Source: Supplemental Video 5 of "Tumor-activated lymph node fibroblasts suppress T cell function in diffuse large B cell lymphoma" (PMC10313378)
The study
The authors use human lymph node samples and a mouse model of diffuse large B cell lymphoma (DLBCL) to ask how fibroblastic reticular cells (FRCs), the fibroblasts that form the lymph node scaffold, respond to the lymphoma and how they affect T cells.

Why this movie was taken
It is the control condition of a 3D motility assay. Human CD3+ tumor-infiltrating lymphocytes (TILs) were seeded together with unconditioned FRCs, not previously cultured with lymphoma cells, in a 3D matrix gel. A companion movie uses FRCs conditioned with primary DLBCL B cells. Single panel, a 3D surface rendering in a gridded box: TILs are magenta/purple; the green network is taken to be the FRCs (the colour is inferred, not stated). A red arrow has been added; its meaning is not stated. The legend gives 3 h of imaging, but the printed clock runs from 0:00:00 to about 1:28:40 (apparently h:min:s) in the usable frames. A scale bar is drawn, length not given.

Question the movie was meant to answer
How do TILs behave over time in a 3D network of unconditioned FRCs?

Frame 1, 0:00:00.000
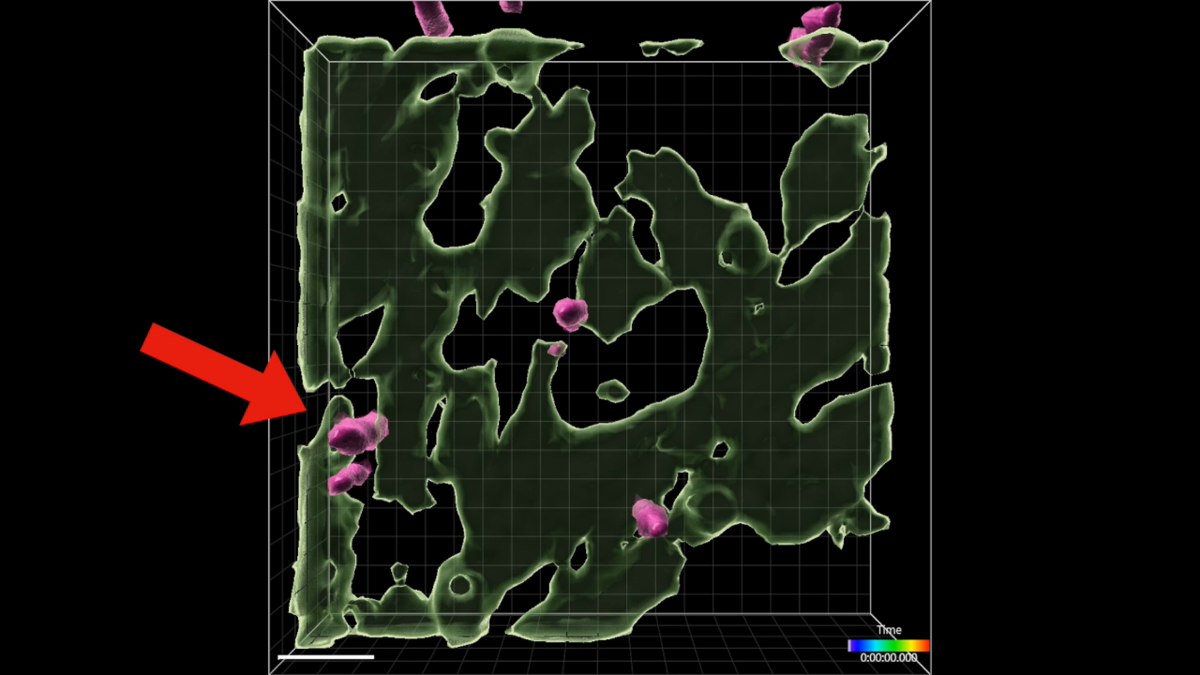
Fibroblastic reticular cells (FRCs) build the lymph node scaffold, and here they have spread and joined into a broad, nearly continuous network broken by cell-free gaps. In lymph nodes, T cells crawl along the FRC network, driven by FRC-derived CCL19 and CCL21 acting through CCR7 and supported by LFA-1 binding to ICAM-1; naive T cells average 10–15 micrometres per minute there (PMC4755752). They pause when they meet antigen or strong adhesive or inhibitory signals. T cells move by actin-driven amoeboid crawling, polarising into a leading edge and a trailing uropod, so this recording is long enough to catch repeated moves and stops. These FRCs have not met lymphoma cells, so the assay sets a baseline for how tumor-infiltrating T cells (TILs) handle the stroma before conditioning changes it.

At time zero the TILs are sparse, and most lie against FRCs or at the margins of gaps, which suggests contact, although the rendered surfaces cannot prove adhesion. Some TILs are compact and others elongated, including the lobed body near the arrow, which could be one polarised cell or two touching cells merged by the rendering. Elongation hints at crawling, but a single time point cannot show motility. The smallest fragment may be debris or part of a cell.

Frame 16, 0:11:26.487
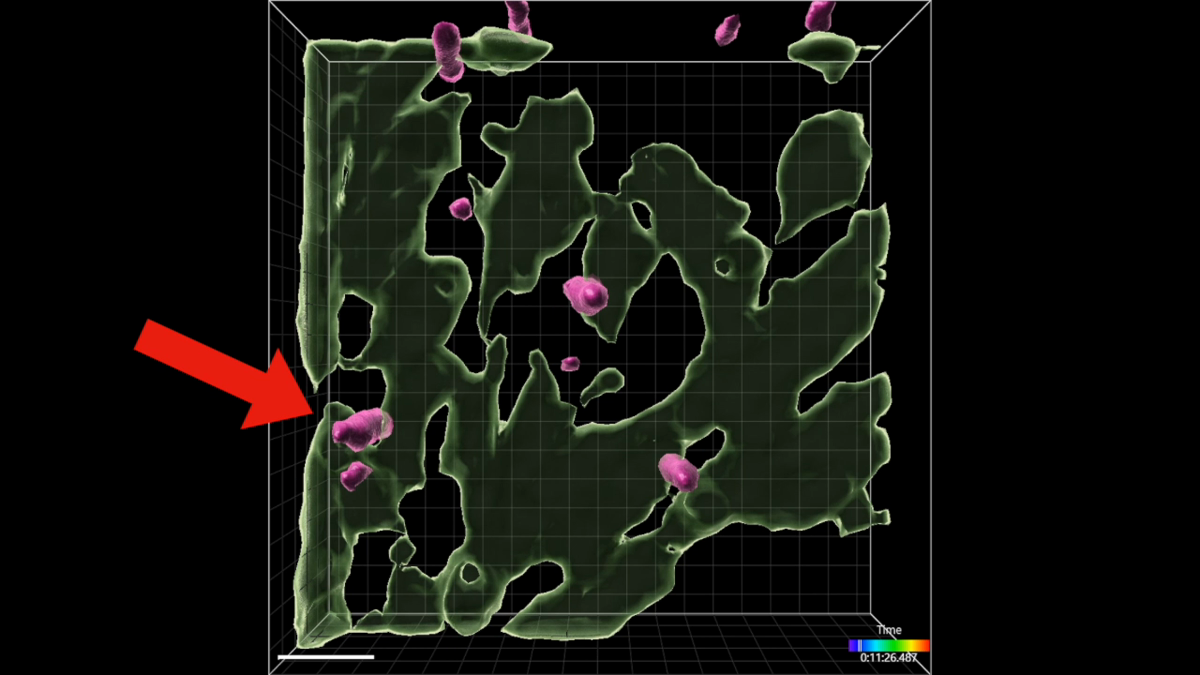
The TILs are already behaving differently from one another on unconditioned FRCs: some crawl while others stay put. The elongated TIL at the lower FRC margin advances at every time point, covering about one body length in 11 minutes and ending beside a gap in the network. That steady progress along stroma fits polarised crawling, but is slow for a T cell. The central TIL shifts little yet alternates between rounded and elongated or lobed, so it is probably probing with its cortex while loosely held at the FRC edge. The lobed body by the arrow barely moves, consistent with a pause or adhesion.

One TIL appears between FRC lobes at about 7.6 minutes and is gone by 11.4, when another appears in the upper gap. This could be one fast cell or different cells changing depth. The small fragment vanishes and returns, so it is probably near the detection limit.

The main FRC sheets persist; thin bridges and gap margins vary, through protrusion and retraction or surface thresholding.

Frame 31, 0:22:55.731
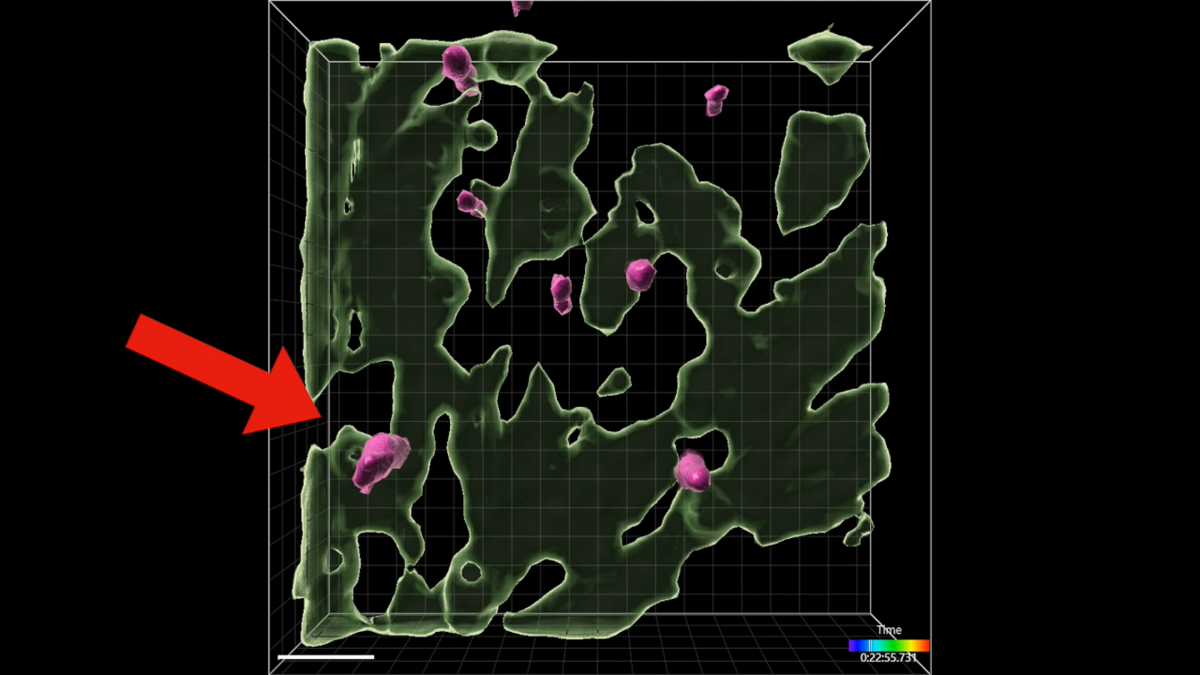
The TILs switch between moving and pausing. The TIL at the lower FRC margin, earlier the steady crawler, rounds up beside the gap and hardly moves after about 15 minutes, so its polarity has probably collapsed into a pause. Another TIL drifts steadily inward from the upper edge through a cell-free region, showing that TILs may also move through the gel without visible FRC support, probably by amoeboid squeezing.

The central TIL forms a necked, two-lobed shape at 15 minutes, which could be a cell with a uropod or two cells touching. Two separate bodies follow and shift by 23 minutes. If the larger one is the original TIL, it has moved about a body length onto the neighbouring FRC lobe, so it was not firmly tethered.

By the arrow, the lobed TIL and its smaller neighbour approach, part, and end as one reoriented body, either in contact or overlapping in depth.

The FRCs beside this pair remodel in opposite directions: the gap above shrinks to about a seventh of its area, consistent with lamella spreading, while the gap directly against the lobed TIL roughly doubles as its thin bridge toward the left edge breaks. A uniform change in surface threshold would not do both, though it may sharpen the edges.

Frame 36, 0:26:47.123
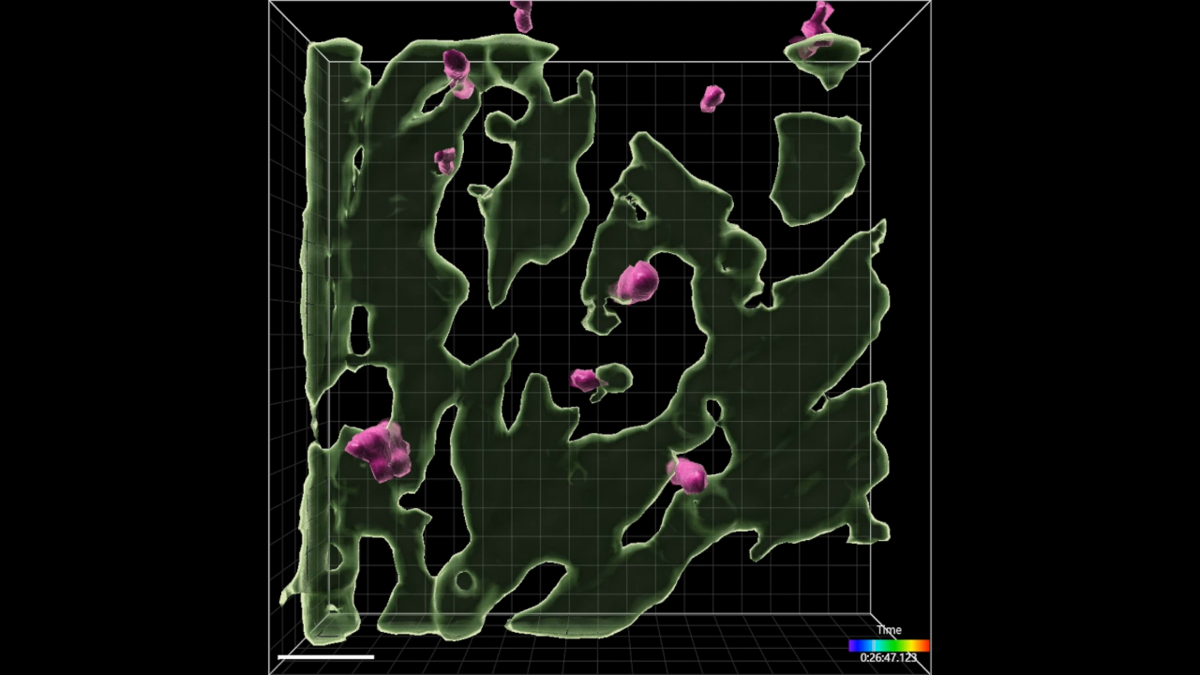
The TILs still divide into movers and stayers, and individual cells keep switching. The elongated TIL in the central gap is gone from its place, and a similar-sized one now lies against the small FRC islet below. If they are the same cell, it crossed about two body lengths of largely stroma-free gel in under four minutes, a plausible T-cell crawling pace and much faster than the earlier margin crawler. A small TIL has likewise probably crossed the upper-left gap to the opposite FRC margin. The TIL that had drifted in from the upper edge now barely shifts and is more compact, so it may have paused.

The body by the arrow's former position stays put but changes from elongated to several lobes, which suggests cortical protrusion without net travel, or touching cells rearranging. A lobed TIL is visible again beside the upper-right FRC islet, where one lay for the first 19 minutes before dropping out of sight at 23. It probably shifted in and out from behind the FRC or past the edge of the field, which cuts close to it, rather than being a new recruit.

The FRCs nearby gain a thin strand across the gap edge while other bridges break, so remodelling goes both ways, though thresholding may exaggerate it.

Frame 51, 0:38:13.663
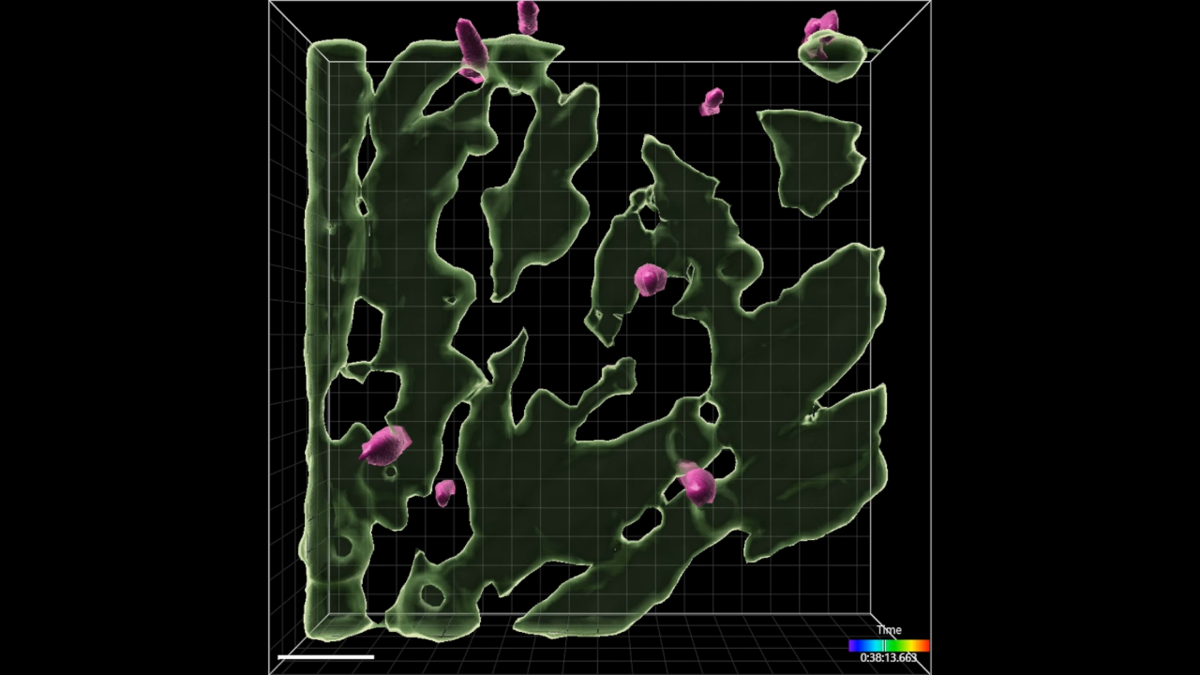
The TILs on unconditioned FRCs keep dividing into residents and movers, and their contacts are temporary. The multilobed body at the left margin resolves into an elongated TIL that stays put and a small one that moves away, from the FRC surface into the gap below. This favours touching cells over one protrusive cell, and suggests adhesion weak enough to break within minutes.

The central TIL elongates, then rounds up while barely travelling, so it has probably paused. The TIL at the lower FRC margin also stays, extending its earlier stop. The small TIL by the islet moves toward the central cell, then is lost from view, as is the one in the upper-left gap; they may have changed depth, joined a neighbour or dropped below detection. The TIL near the top FRC edge shifts outward and stretches, consistent with renewed polarity.

The FRC islet lengthens toward the main sheet and joins it by 30 minutes, is separate again at 34 and rejoins by 38, so this contact is unstable rather than a single fusion. Bridges divide the openings beside the lower TIL, while a lower-left strut thins and breaks. Continuing protrusion and retraction probably explain this, although thresholding contributes.

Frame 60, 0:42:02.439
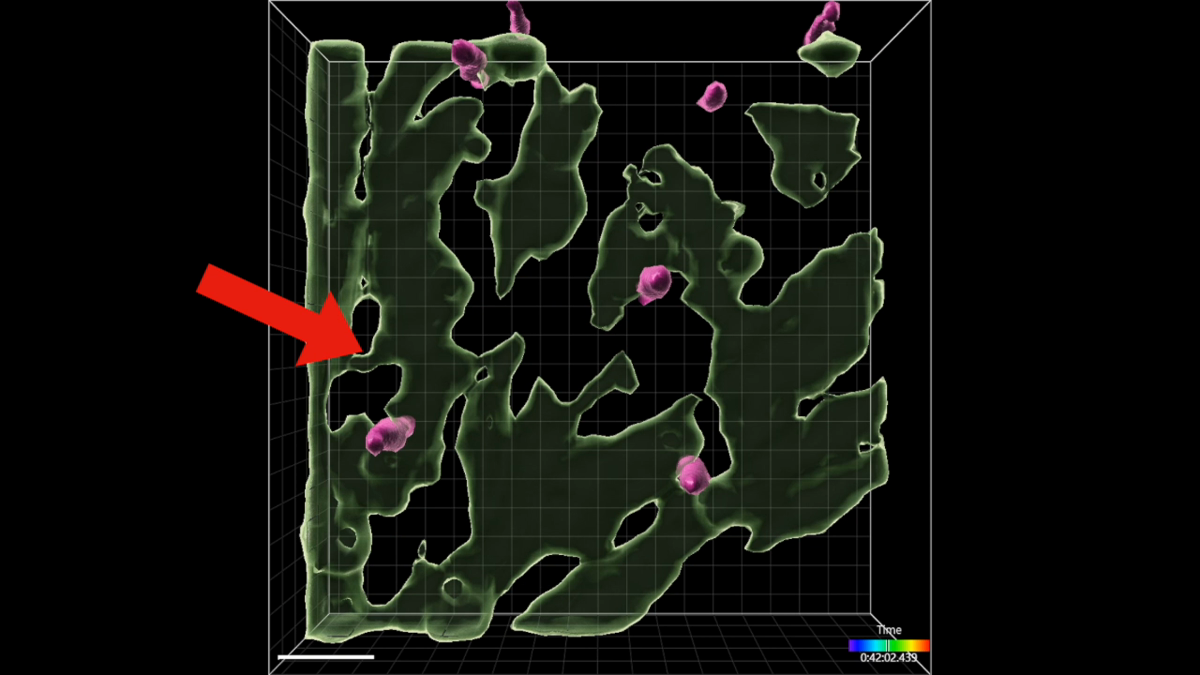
The TILs mostly hold their positions over these four minutes, changing shape more than place. The TIL at the left margin goes from one tapered body to a waisted, two-lobed one on the same patch of FRC. It is probably still remodelling its actin cortex while adherent, although a second touching cell is again possible. The central and lower-margin TILs move by only a fraction of a body length, prolonging their pauses. The TIL at the top FRC edge shortens and becomes lobed, so its recent stretch did not lead to sustained crawling. By contrast, the TIL beside the upper-right islet stretches outward, perhaps polarising.

The small TIL that left the left-margin cell is no longer visible in the gap; it may have moved quickly, changed depth or dropped below detection.

The FRC bridge beside the lower TIL is lost, reopening the gap, while the lower-left sheets join and the left and middle sheets connect more broadly. Stromal contacts therefore seem as reversible as the TILs' shapes, though thresholding could break or join thin links.

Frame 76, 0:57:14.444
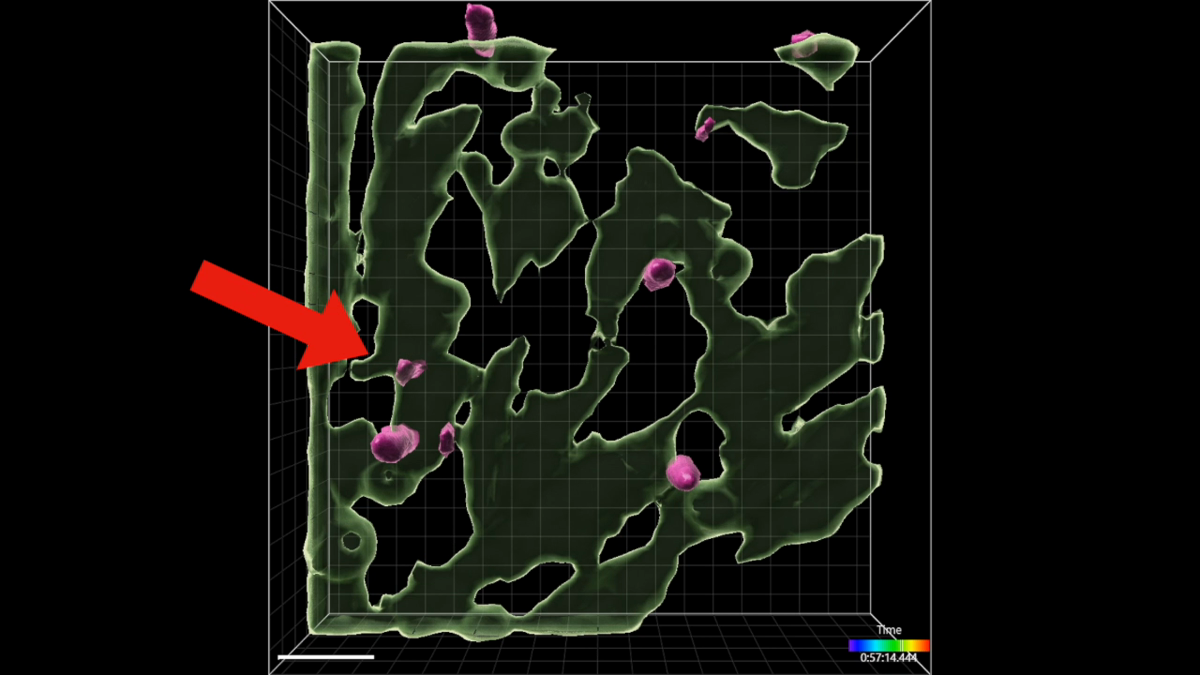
The TILs stay mostly local but exchange contacts within minutes. The left-margin body lengthens, then splits into a rounded TIL that stays on its FRC patch and a small one that remains a short distance away. This favours two touching cells over the single remodelling cell I preferred at 42 minutes. A further TIL appears on the same FRC sheet and alternates between its two margins, covering one to two body lengths each time. It could be one cell reversing polarity and searching the surface, but its visible size changes almost threefold between time points, so it may instead be moving in depth, partly sinking beneath the FRC surface, or be more than one cell.

The central and lower-margin TILs barely travel, extending long pauses. The TIL at the top FRC edge edges outward by about a body length, reaching the limit of the field. The one at the upper-right islet shortens, extends again and ends largely hidden against the FRC.

The FRCs reach out too: an islet's extending arm meets the TIL drifting in free gel. The narrow FRC strip between the lower TIL and a neighbouring slit breaks at 53 minutes and re-forms by 57, while the larger gap beside that TIL stays open; thresholding may affect such thin links.

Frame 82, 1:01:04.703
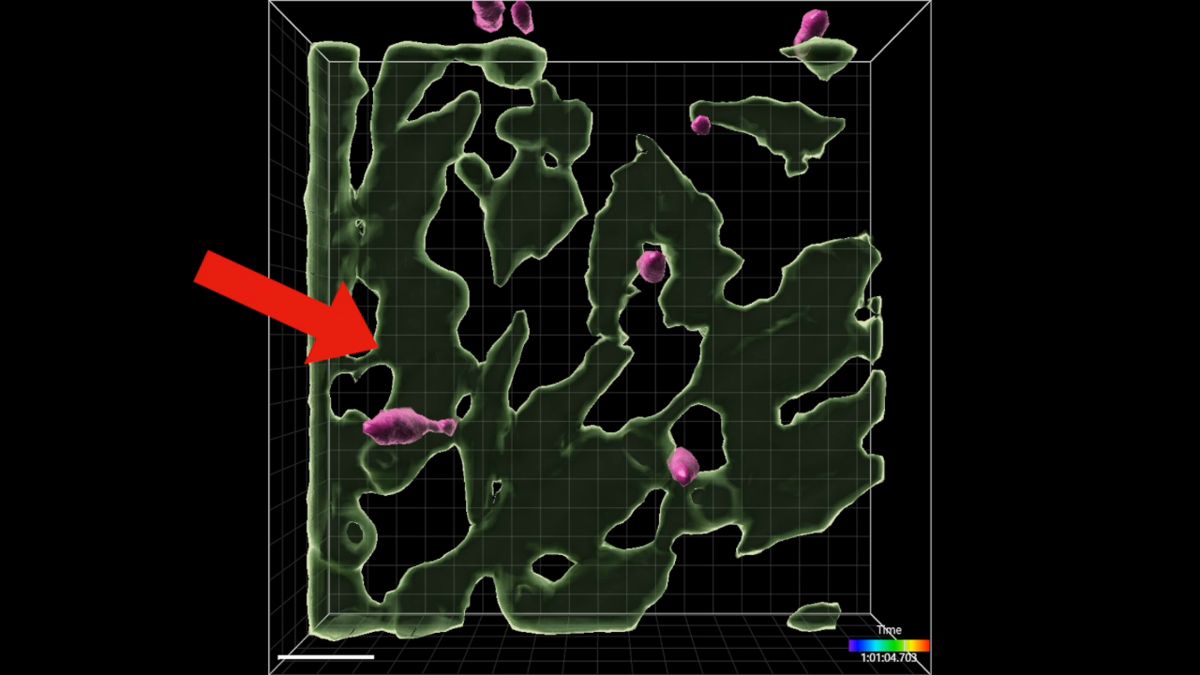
The left-margin TIL again links up with its small neighbour, and the pair becomes one tapered body whose narrow neck ends in a bulb about where the small TIL lay. The TIL that shuttled across this FRC sheet disappears at the same moment, and the tapered body covers about the same area as all three earlier bodies together. Renewed contact among two or three TILs is therefore more likely than one polarised cell growing a uropod, although overlap in depth and the surface threshold keep the uropod reading open.

At the top FRC edge one TIL is replaced by two bodies just beyond the stroma, probably touching cells separating or a new arrival; both are cut by the limit of the field, so their shapes cannot be read. The upper-right TIL stretches outward again, now projecting well beyond its islet, while the central and lower-margin TILs remain paused.

The FRCs thicken the strut below the central TIL and join at the left edge, but lose a thin contact between the upper sheets, so remodelling still runs both ways, subject to thresholding.

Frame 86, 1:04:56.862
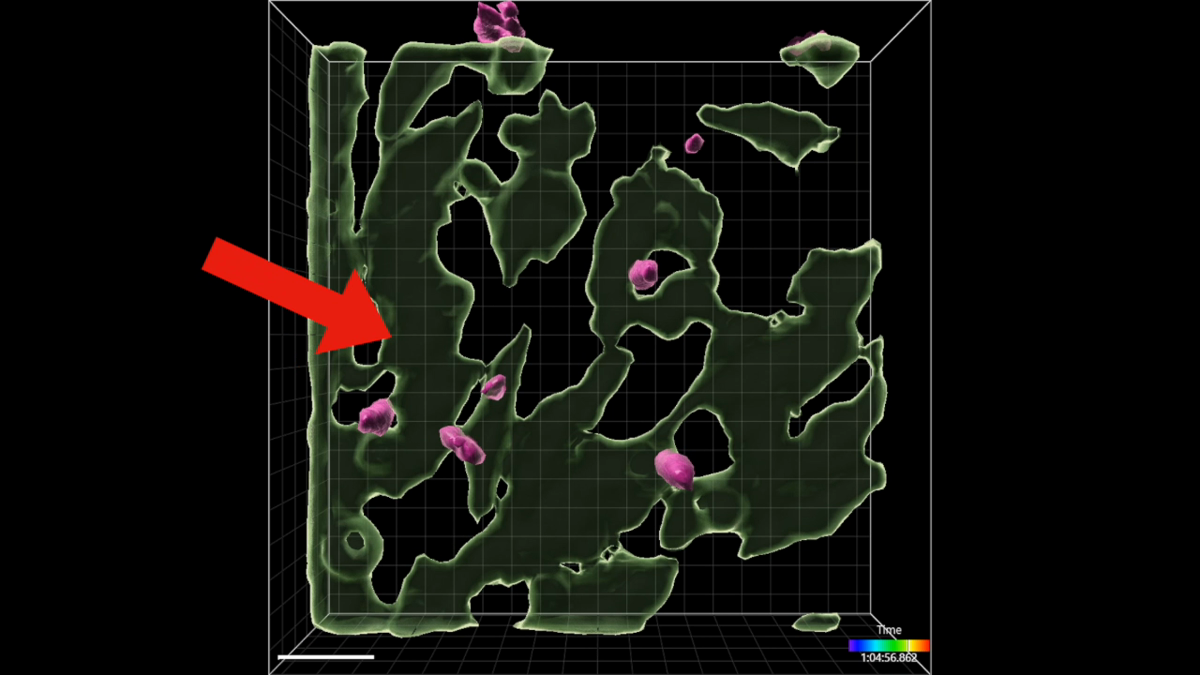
The left-margin TIL group breaks its contacts again, this time into three bodies. A compact TIL stays beside the small gap on its FRC patch, a two-lobed one lies roughly where the terminal bulb had been, and a smaller one sits farther along the neighbouring FRC margin. Together they cover nearly the same area as the tapered body, which supports several touching TILs over one cell with a uropod. Cells probably detach and crawl along stroma, though one may have come from another depth.

The two TILs beyond the top FRC edge now form one lobed cluster against it, suggesting renewed stromal contact, although the field edge hides part of them. The upper-right TIL no longer projects outward and is largely hidden by its islet, so its stretch has probably retracted. The small TIL touching the islet's arm now lies in free gel, so that contact was brief. The central and lower-margin TILs change shape but stay local.

The FRCs bridge the gap below the central TIL and broaden the contact between the left and middle upper sheets. Meanwhile the middle sheet loses its neck to the top edge, and links around the lower-left strip and the bottom sheet open; thresholding may exaggerate both.

